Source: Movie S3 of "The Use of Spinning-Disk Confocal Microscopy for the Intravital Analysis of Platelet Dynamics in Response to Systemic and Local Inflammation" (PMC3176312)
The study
The authors label platelets inside living, anaesthetised mice, by intravenous fluorescent antibody or with a transgenic reporter, and film them in the vessels of several tissues, with or without the inflammatory stimulus LPS.

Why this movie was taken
It is a control, from the ear of an untreated C57BL/6 mouse. The ear needs no surgery before imaging; hair is removed with depilatory cream and the ear is held flat under a coverslip. Single overlay panel. Red: PE anti-CD49b, platelets (it also labels rare, larger, fainter NK cells). Blue: Alexa Fluor 647 anti-Gr-1, neutrophils. Green: Alexa Fluor 488 anti-CD31, endothelium. Upright spinning-disk confocal, 20×/0.95W objective. The colours are captured one after another, typically 500 ms each in the ear, so fast objects may blur or be offset between colours. Scale bar 20 µm. No clock is printed and the frame interval is not stated.

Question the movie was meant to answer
How do platelets behave relative to the vessel wall and to any neutrophils in a resting tissue that has not been operated on?

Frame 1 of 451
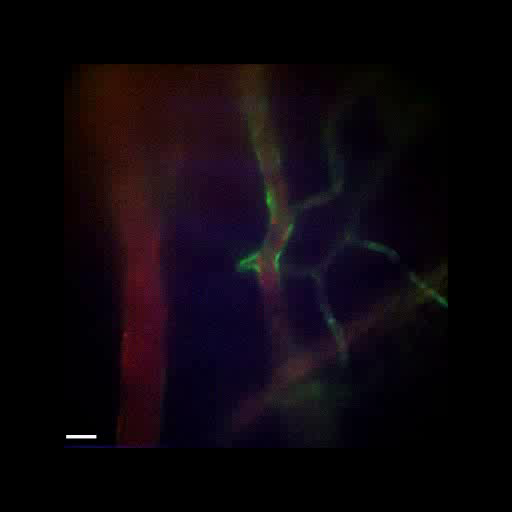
The resting ear skin is being perfused through a small microvascular network, and its platelets appear to be mostly in free flow. CD31 outlines the endothelium of a vessel about 10 µm wide, most strongly where branches leave it, and of capillaries only a few micrometres across. A larger vessel, about 25–30 µm wide, runs alongside with little CD31 signal; a single frame cannot say whether it is an arteriole or a venule.

Anti-CD49b fills the larger lumen as an almost even haze rather than separate dots. Platelets carried through during a roughly half-second exposure would smear in this way, although unbound antibody may add to it. One small bright point at the larger vessel's edge could be a platelet touching the wall, but only persistence in later frames would show that. No discrete Gr-1-positive neutrophil is evident; the diffuse Gr-1-channel signal between vessels has no cell shape and is probably background.

In healthy vessels, endothelial nitric oxide and prostacyclin restrain platelets, and intact endothelium hides collagen from them. Without LPS or surgery, the movie tests how often platelets still contact the wall or any neutrophils, and whether those contacts last. This is the baseline for judging inflammation.

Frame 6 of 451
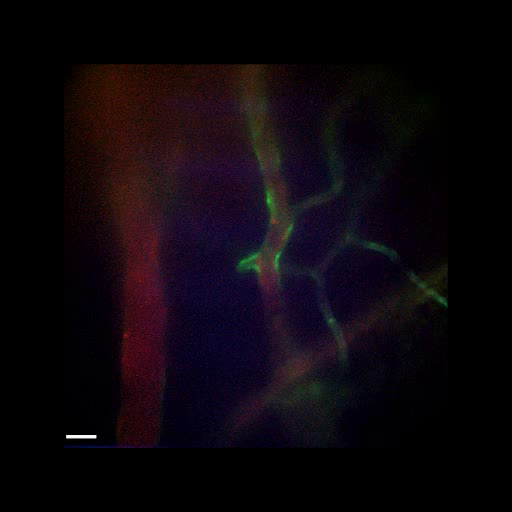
The resting network shows no visible change over these frames. The platelets stay an unresolved anti-CD49b haze in the larger lumen, with no aggregate and no Gr-1-positive neutrophil.

The bright anti-CD49b point at the larger vessel's edge keeps its position in every frame. Its size, about 2–3 µm, fits a single platelet held at the wall, and a platelet carried in the stream would have been swept away. A second, fainter point on the wall of the CD31-outlined vessel, just above its branches, also stays put. However, the frames are so alike that some may repeat one captured image, so this persistence could span little real time.

If these are platelets, a brief GPIb–von Willebrand factor tether or a firmer integrin bond could hold them, but antibody stuck to the wall would look the same. Neither point grows, so nothing here suggests they are recruiting more platelets; later release would favour a transient tether.

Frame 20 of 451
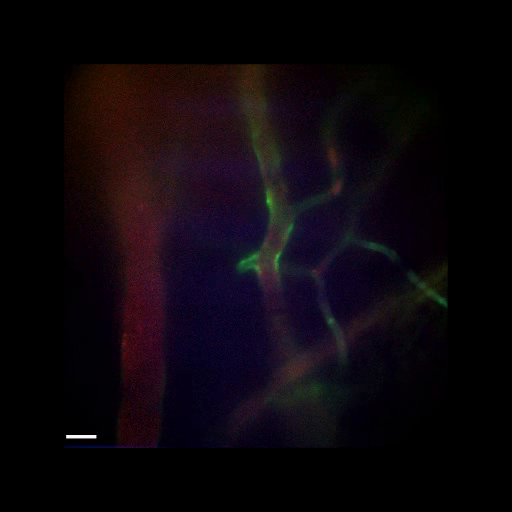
Individual platelets are now resolvable in the capillaries, where slow, confined flow separates them better than the larger lumen does. A compact anti-CD49b point about 2–3 µm across emerges at a capillary fork, is brightest around frames 15–18 and is dim by frame 20. This fits one platelet briefly delayed where flow divides, with or without adhesion. In the upper capillary loop, an elongated signal appears by frame 15 and is still at the same place at frame 20, when a second lies at the bend. Their lengths, around 10 µm, could reflect several platelets in single file or smearing during exposure, although the first one's failure to move between two captured images means it was held up there; a deformed NK cell is possible. Flow direction remains unclear.

The faint point above the branches is gone by frame 8, so it was a passing platelet or brief contact. Its earlier persistence was a repeated image, as frames 15 and 18 are too. The larger vessel's wall point holds its site through three captured images. At frame 20 it has weakened and a brighter point lies about 5 µm farther along the wall, so the platelet may be creeping or a second one has joined. No aggregate or Gr-1-positive neutrophil appears.

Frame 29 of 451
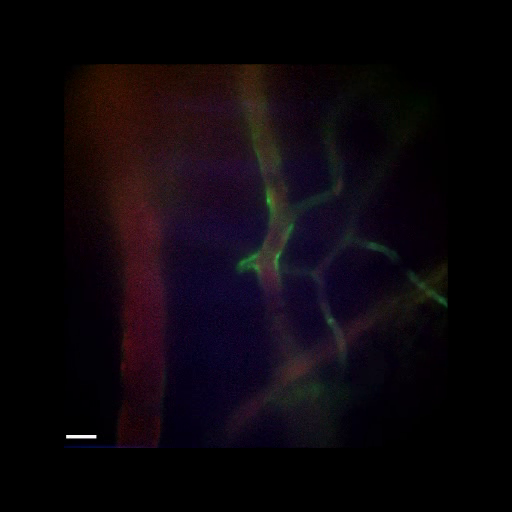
The capillaries clear most of the platelet signal that had been held up in them, which points to passing delays rather than stable adhesion. The anti-CD49b point at the fork and the elongated signal in the upper loop are both present through frame 23 and gone by frame 26. A weak remnant stays at the loop's bend, either a platelet still paused there or another passing through.

The frames fall into two near-identical sets, so this is one new captured image, and the departures cannot be timed or given a direction. In capillaries this narrow, red cells travel in single file and carry small particles in the plasma gaps between them (PMC5511268), so brief stalling at forks and bends needs no platelet activation. The clearing makes a lodged NK cell less likely in the upper loop.

On the larger vessel's wall, the platelet-sized point held since the opening is gone from its first site, and a distinct point of similar size now sits about 20 µm farther along. The first platelet may have let go and tethered again, or a new one may have arrived. No aggregate builds up, and no Gr-1-positive neutrophil appears.

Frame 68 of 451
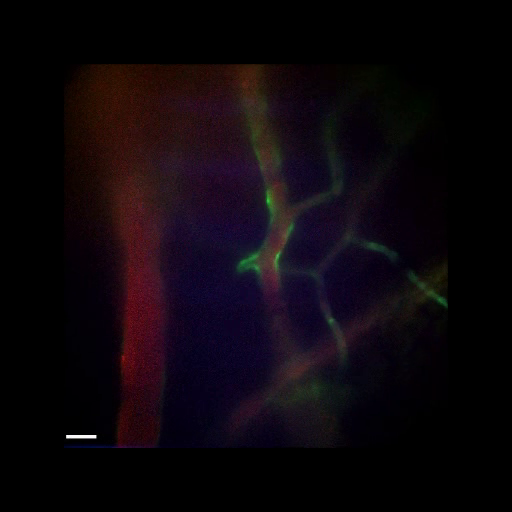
One platelet-sized contact on the larger vessel's wall now holds, while the capillary fork delays platelets without keeping them. The anti-CD49b point that took its place on the far wall at frame 26 is present in every captured image from frame 32 through frame 68, within about 5 µm of one site, while capillary signals change around it. A platelet arrested or crawling slowly fits this better than repeated chance contacts; wall-bound antibody could look the same. It does not grow, so it is not recruiting a thrombus. Another point low on the opposite wall is clear around frames 35–42, then fades, consistent with a transient contact.

At frame 35 anti-CD49b forms a bright point at the capillary fork, with streaks along adjoining branches, and by frame 42 it has cleared. The streaks fit a moving platelet, or several in file, smeared during exposure. A second delay at this fork supports the view that branch geometry and single-file traffic slow platelets here, probably without activation.

The larger lumen is brighter at frame 68, but one image cannot separate more platelets from a signal fluctuation. No Gr-1-positive neutrophil is evident.

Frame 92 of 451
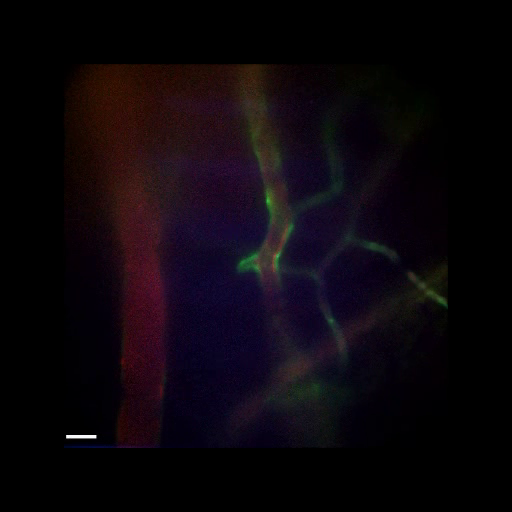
The larger vessel's wall still holds its platelet-sized point, now in twelve consecutive captured images since frame 26 and within about 5 µm of one site. If the three colours were taken at the typical half second each, that is at least about 16 seconds, which means arrest or slow crawling rather than a brief touch. It neither brightens steadily nor gathers neighbours, so resting endothelium can hold a lone platelet without building a thrombus. A faint new mark lies on the opposite wall.

In the upper loop, anti-CD49b appears at the bend by frame 76, extends along the segment joining the CD31-outlined vessel at frames 80–84, and is gone by frame 88. This order suggests drainage toward that vessel, though separate platelets could look the same. Drainage would make it a venule, but its strong CD31 argues the other way: in this study's brain control the arteriole is the CD31-bright vessel.

At frame 92, a streak about 25 µm long lines that vessel's inner wall beside its branches. It could be platelets sliding near the endothelium during exposure, since red cells tend to push platelets outward in vessels this size. A distal capillary also gains signal. The lumen's brightness falls from frame 76, so the earlier rise was a fluctuation. No Gr-1-positive neutrophil appears.

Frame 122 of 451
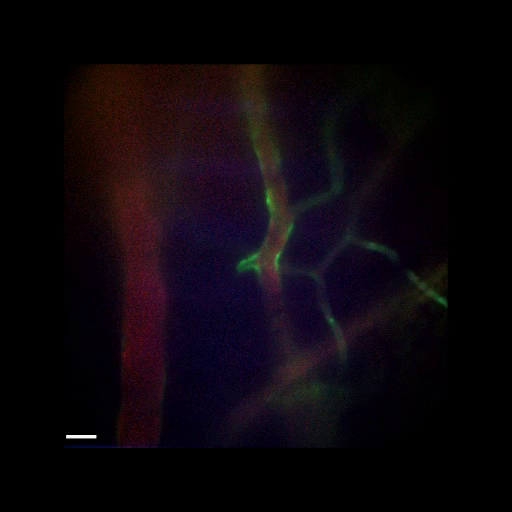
The larger vessel's long-held platelet lets go, showing that even a lasting contact with resting endothelium can reverse. Its far-wall anti-CD49b point, at one site since frame 26, falls to background from frame 98. By frame 122 a fainter point lies a few micrometres away, probably a new contact.

Platelets also pass along the walls of the CD31-outlined vessel in bursts, and none of these contacts becomes a lasting deposit. Anti-CD49b marks single-platelet-sized points beside the side branch at frame 102 and again, slightly to one side, at frame 112. At frame 117 a beaded row about 60 µm long runs through the branch region, and it is gone by frame 122. The row fits several platelets travelling close together, or one pausing repeatedly during exposure; an anchored aggregate should have stayed.

The inner-wall streak persists through about frame 107, then fades, so my reading of platelets sliding during a single exposure was too simple; repeated near-wall traffic or a slow contact is likelier. Two capillary forks also gain points, at frames 107 and 117, and both clear. No Gr-1-positive neutrophil is evident.

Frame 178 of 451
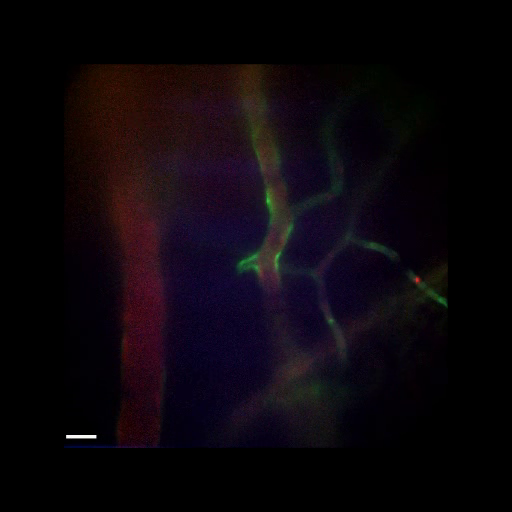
Platelets keep touching the walls and crossing the capillaries one or a few at a time, and no contact seen here builds into a deposit. On the larger vessel, an anti-CD49b point of single-platelet size appears on the far wall at frame 141 and leaves only a weak remnant at the same site by 150. Another lies low on the opposite wall at 159. At 169 a streak runs along the far wall, ending about 15 µm from the 141 site; the next captured image shows a compact point about 5 µm from that end, and by 178 it has faded. These contacts are much shorter than the one held at frames 26–92, so the same wall supports both brief and lasting contact.

A compact signal beside the CD31-outlined vessel's side branch at frame 150 has cleared by 159, so this disturbed-flow site does not retain it. In the distal capillary, signal at the fork at 169 is followed by points about 30 and 70 µm beyond it at frames 170–175, then by one about 50 µm beyond at 178. One platelet moving outward fits the fork, 30 and 50 µm positions, but separate platelets would look the same.

The larger lumen brightens around frames 150–169, then dims, again without accumulation. No Gr-1-positive neutrophil appears, so platelet–neutrophil contact remains untested.

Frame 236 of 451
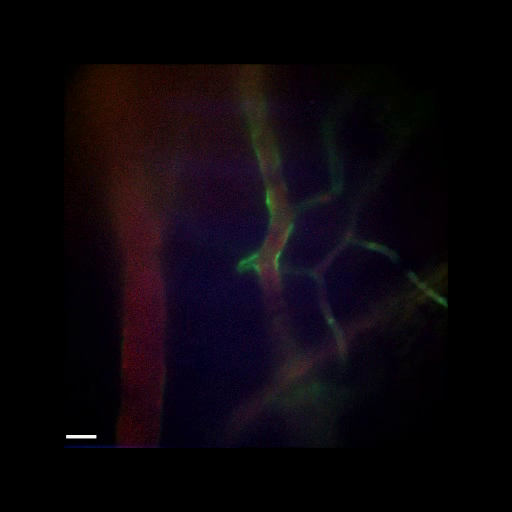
A platelet holds firmly to resting endothelium for several captured images and then moves off, as the earlier far-wall platelet did. On the larger vessel's wall nearer the CD31-outlined vessel, a bright anti-CD49b point keeps one site through three images, frames 200–217, while other platelet signals change. In the next image, around frame 218, that site is empty and a similar point lies about 18 µm farther along the same wall; by 226 it is nearly gone. This fits arrest, release and sliding or re-tethering downstream, although a second platelet could look the same. It does not grow while held.

The opposite wall shows weak signal within a few micrometres of one site from frame 188 onward, brightening at 207 and recurring at 226–235. Contacts may favour certain spots, and fixed antibody there is not excluded.

Beside the CD31-outlined vessel's side branch, platelet-sized signal shifts by several micrometres across frames 188–205, then clears, and returns at 224–235. The shifting sites suggest platelets sliding or replacing one another where flow is locally slowed. The distal capillary at 200–211 and its fork at 226 also carry signal that moves on. No Gr-1-positive neutrophil appears.

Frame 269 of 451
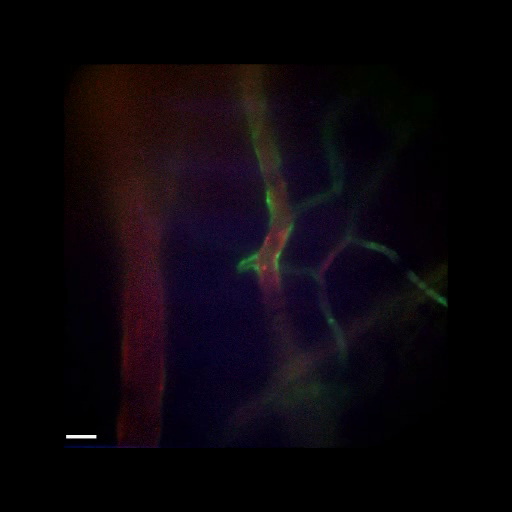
Platelet traffic picks up after a quiet stretch, yet the endothelium still shows no sign of building a thrombus. At frame 253 anti-CD49b marks one platelet-sized point on the larger vessel's far wall and another at the distal capillary fork; by 258 the first is dimmer and about 4 µm farther along, and the second is clear. On the wall nearer the CD31-outlined vessel, a small point holds nearly the same site from 254 through 269, across three captured images, while other platelet signals change. This is now the third platelet-sized point seen to hold on the larger vessel's wall, after those at 26–92 and 200–217, so resting endothelium here tolerates occasional lone tethers without recruiting more platelets. Release of this one is not yet seen.

In the capillaries, signal near the distal fork at 263 is followed at 269 by a streak closer to the fork beside the CD31-outlined vessel. This weakly supports drainage into that vessel, though separate platelets could look the same. Several points now lie in its branch region, too scattered to be one aggregate. No Gr-1-positive neutrophil appears.

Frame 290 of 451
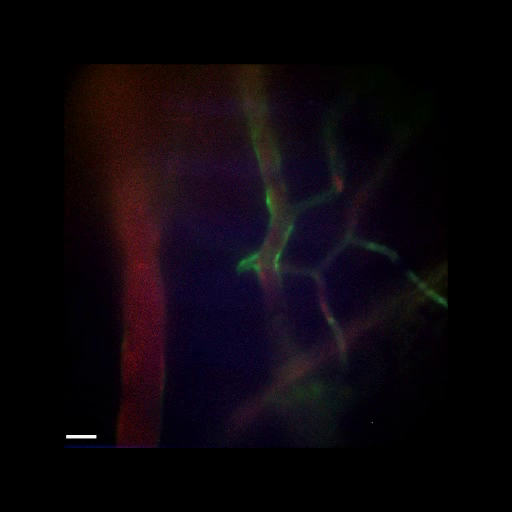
Platelets clear quickly from the smaller vessels, then several capillaries fill together, while one platelet-sized contact in the larger vessel stays put. The scattered anti-CD49b points in the CD31-outlined vessel's branch region are gone by frame 273, confirming that they were not an aggregate. One platelet-sized point returns beside the side branch at 279–283 and fades by 287. The larger vessel's far wall gains a point in those same frames, which then weakens; 279 and 283 are one captured image, so its duration is uncertain. The near-wall point first held at 254–269 dims but remains at the same site in every image to frame 290. A platelet still tethered there fits, with part of its label bleached or lost; antibody left on the wall could look the same.

At frame 290, anti-CD49b marks the upper loop's bend, a capillary above the distal fork, and a streak about 15–25 µm long in the capillary descending from the nearer fork. The larger lumen brightens too. A fluctuation in platelet delivery or signal could explain this; the shared timing does not require activation. Single-file platelets smeared during exposure fit the streak, but one image gives no direction. No Gr-1-positive neutrophil appears.

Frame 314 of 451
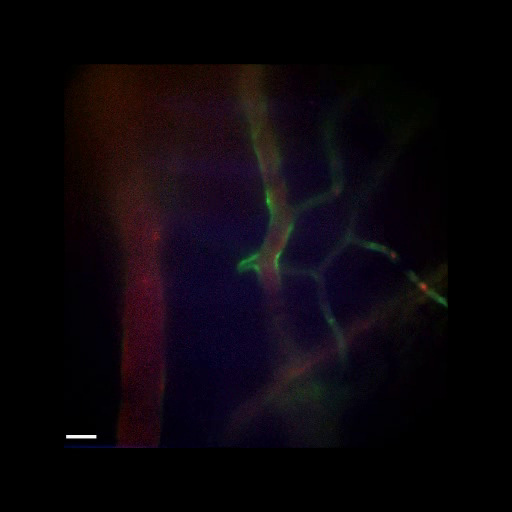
Platelets pass through the capillaries in succession, and the signal that filled several of them at frame 290 clears without lodging. The anti-CD49b streak in the descending capillary and the signal at the upper loop's bend are gone by 298. The loop's connecting segment gains signal at 302–306. This resembles the bend-then-segment order seen at 76–84, but here a captured image with an empty loop separates the two, so different platelets are likely and the order says little about direction.

Beyond the distal fork, signal lies near the fork at 298. A compact point at 310 is followed by one about 5 µm farther out at 314, and another sits farther along. This favours outward flow here, so the inward drainage I suggested from 263–269 looks doubtful on this route; separate platelets remain possible.

In the larger vessel, a platelet-sized point over the lumen stays nearly in place from 310 to 314 while capillary signals change. It is probably briefly tethered to the wall above or below. A new point marks the near wall at 314, well upstream or downstream of the faint one that has stayed on that wall since frame 254. None has formed an aggregate, and no Gr-1-positive neutrophil is evident.

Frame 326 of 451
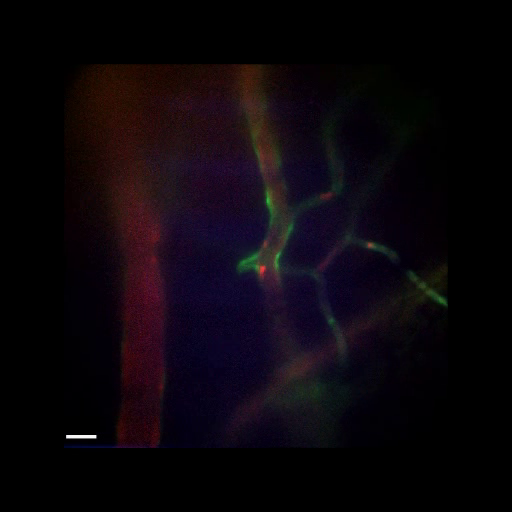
The CD31-outlined vessel's side branch now holds platelets for longer than one captured image. Anti-CD49b appears there by frame 320 and stays, slightly reshaped, at 326 while capillary signals move on. At about 3 by 7 µm, it is probably two or three platelets or one stretched platelet, briefly tethered where flow is disturbed. Another point lies on the wall nearby at 326, but this is not yet growth into an aggregate. Frames 314–318 and 320–324 are repeats, so only three images contribute.

In the upper loop, signal moves from above the bend at 320 to the connecting segment at 326, further supporting drainage into this vessel. Beyond the distal fork, signal shifts about 15 µm outward by 320, favouring outward flow, although separate platelets could look the same.

In the larger vessel, the near-wall point spans all three images but fades at 326, suggesting a loosening tether; the point over its lumen is no longer clear. No Gr-1-positive neutrophil is evident.

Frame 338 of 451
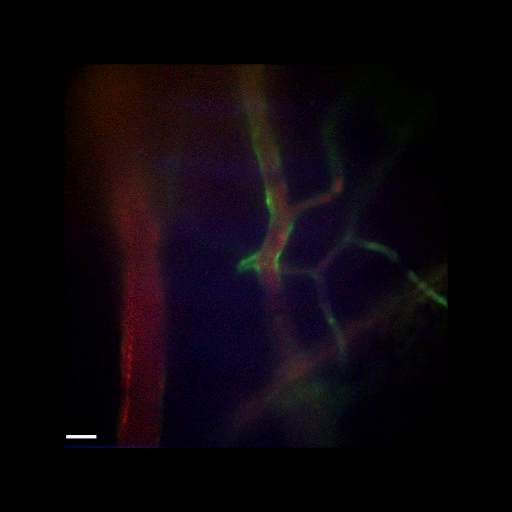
The platelets tethered at the CD31-outlined vessel's side branch have let go, so even the longest contact there was reversible. Anti-CD49b shrinks from an elongated patch at 326 to a compact, single-platelet-sized point at 332 and is gone at 338. With repeats discounted, it spans three captured images (320, 326, 332). The shrinkage suggests stepwise loss, or a stretched platelet rounding before release, and argues against a growing thrombus. On the larger vessel's near wall, the point that appeared at 314 and dimmed at 326 is clearer again at 332, so it had not detached.

In the larger vessel, a beaded anti-CD49b streak appears along the far wall at 338, bright over about 70 µm with fainter signal extending it toward 100 µm. One platelet skimming the endothelium during a roughly half-second exposure would need about 130–200 µm/s, plausible for slow near-wall flow; several platelets, or a rare NK cell, could look similar. Its persistence is untested.

Platelet signal enters the upper loop above its bend at 332, then fills the bend and connecting segment at 338, again favouring drainage into the CD31-outlined vessel. No Gr-1-positive neutrophil is evident.

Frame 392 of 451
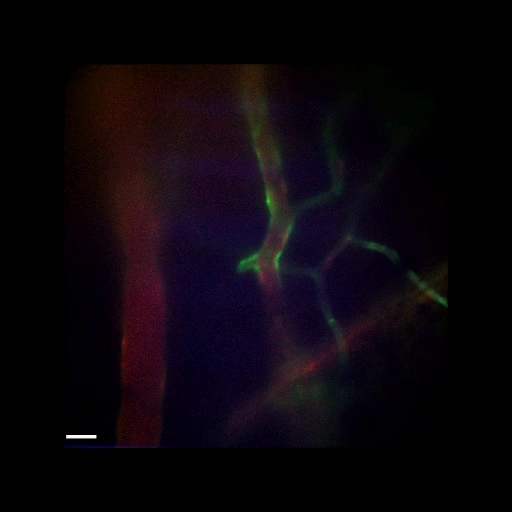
Resting endothelium survives the largest anti-CD49b event so far without building a thrombus, but the wall keeps some platelet signal afterward. The far-wall streak is gone by 347, favouring transit over a deposit. At 365 a granular patch about 20 µm across spans much of the larger vessel's lumen, with a compact bright centre, and it is gone in the next captured image. It could be a loose group of platelets, a small passing aggregate, or an NK cell blurred out of focus. Its lack of stretching along the vessel suggests slow passage or brief contact with the wall above or below.

On the far wall, a platelet-sized point appears at 356. After the patch clears, two points mark the wall at about its level, a very bright point lies at 374 within about 3 µm of the 356 site, and dimmer signal remains through 392. The patch may have left platelets behind, or this is a favoured spot with some fixed antibody. The near wall's faint point, present since 254, also stays through these frames. The CD31-outlined vessel's side-branch region gains signal at 374–392, shifting by several micrometres, so repeated contacts are likelier than growth. At 392 a point also marks the deeper oblique vessel. No Gr-1-positive neutrophil is evident.

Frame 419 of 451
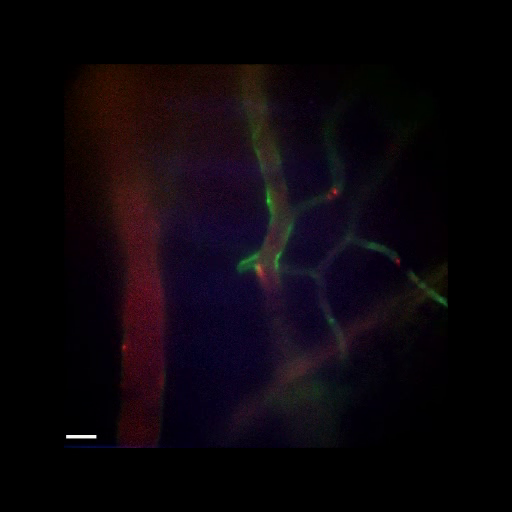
Platelets return to the same few sites in the resting network and still leave them. At the CD31-outlined vessel's side branch, anti-CD49b is still compact and bright at 401, weaker and shifted at 405, and absent at 410–415. A brighter patch, about 10 µm long, appears at 419, probably several platelets or one sliding along the wall. Loss before return argues for fresh contacts at a slow-flow site rather than a growing thrombus. On the larger vessel's far wall, a point at 405 fades and one reappears at 419 within about 3 µm, again suggesting a favoured spot. The point in the deeper oblique vessel also clears.

In the upper loop, signal at 410–415 (one repeated image) lies both in the connecting segment and above the bend, and compact points sit at the bend at 419. The platelets above the bend could be the ones that reach it next, so this order still fits drainage into the CD31-outlined vessel, with the earlier segment signal belonging to platelets ahead of them. Beyond the distal fork, an outer streak is followed by a point nearer the fork, which separate platelets would explain and which says little about direction. No Gr-1-positive neutrophil is evident.

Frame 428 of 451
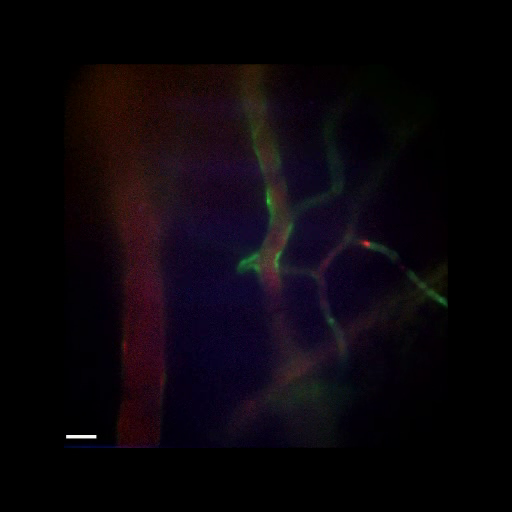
Platelets leave the sites they occupied at frame 419, showing again that the resting endothelium permits contact without building a thrombus. At the CD31-outlined vessel's side branch, the elongated anti-CD49b patch becomes a compact point at the branch mouth by 422 and is gone by 428, so its platelets slid away or were replaced before clearing. The larger vessel's far-wall point vanishes at 422, then returns within about 2 µm at 428. Permanently fixed antibody should not disappear, so renewed contact at a favoured spot is likelier. Frames 422–425 are one repeated image.

In the upper loop, platelet signal passes from the bend at 419 to the connecting segment at 422 and clears. With the signal above the bend at 410, this makes a plausible run of above bend, bend and segment, again favouring drainage into the CD31-outlined vessel. Signal at the nearer capillary fork is followed at 428 by faint filling between the forks and a bright point beyond the distal one. Outward flow would fit, but different platelets could too. No Gr-1-positive neutrophil is evident.

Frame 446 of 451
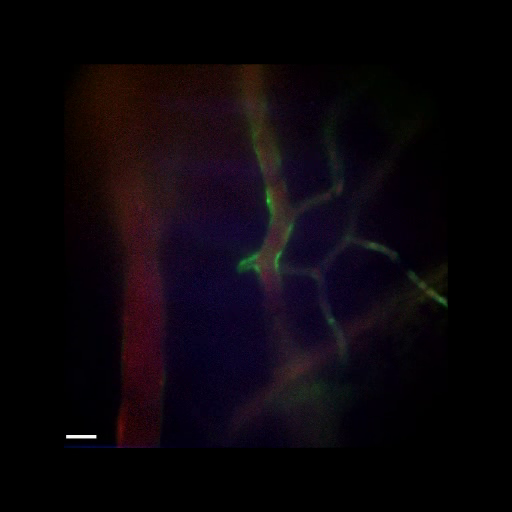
Platelets keep moving through the resting network, and none of their contacts builds a deposit. The bright anti-CD49b point beyond the distal fork is replaced in the next captured image by a similarly bright one about 60 µm farther out, which then clears. This strengthens the case for outward flow there. The capillary between the forks empties, refills and empties again. In the upper loop, points lie above the bend and in the connecting segment at 440, and signal is strongest at the bend at 446. Movement from above the bend fits drainage into the CD31-outlined vessel, but the signals are too weak to follow one platelet.

On the larger vessel's far wall, signal at the favoured site broadens at 434, forms a streak about 15 µm long at 440, and is gone by 446, when a longer glow lies more than 50 µm along the same wall. A released platelet may have slid there, or new ones arrived. The faint near-wall point, in contrast, is still at its site. Adjacent frames repeat, so only four images contribute. No Gr-1-positive neutrophil appears, leaving platelet–neutrophil contact untested.

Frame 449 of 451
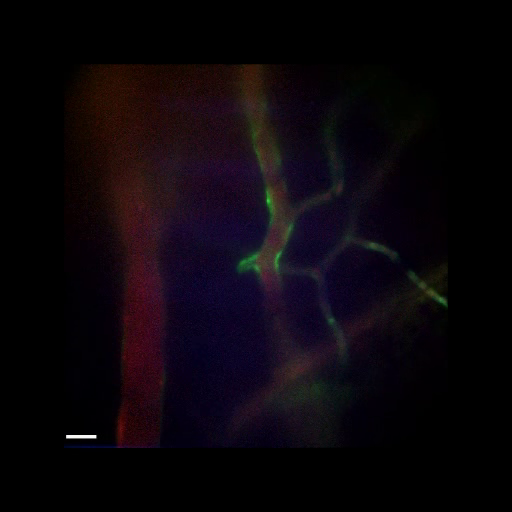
The resting network shows no visible change, because these frames repeat one captured image. The anti-CD49b glow along the larger vessel's far wall therefore keeps its position without showing that platelets have arrested there; whether it marks sliding platelets or a tether stays open. The faint near-wall point gains no time from these frames either, but it has been at nearly the same site in every captured image since frame 254, so one small contact is still in place as the recording ends. The capillary forks and the CD31-outlined vessel's side branch hold no bright platelet signal.

Across the movie, platelets mostly flow and pause at branches. A few lone ones hold to the wall much longer than the rest, yet none visibly recruits others into a lasting aggregate. This fits intact endothelium restraining platelet activation more than it prevents every contact, probably through nitric oxide, prostacyclin and concealed collagen, though none of these was tested here. No Gr-1-positive neutrophil appears, so the movie cannot show how platelets treat resting neutrophils.

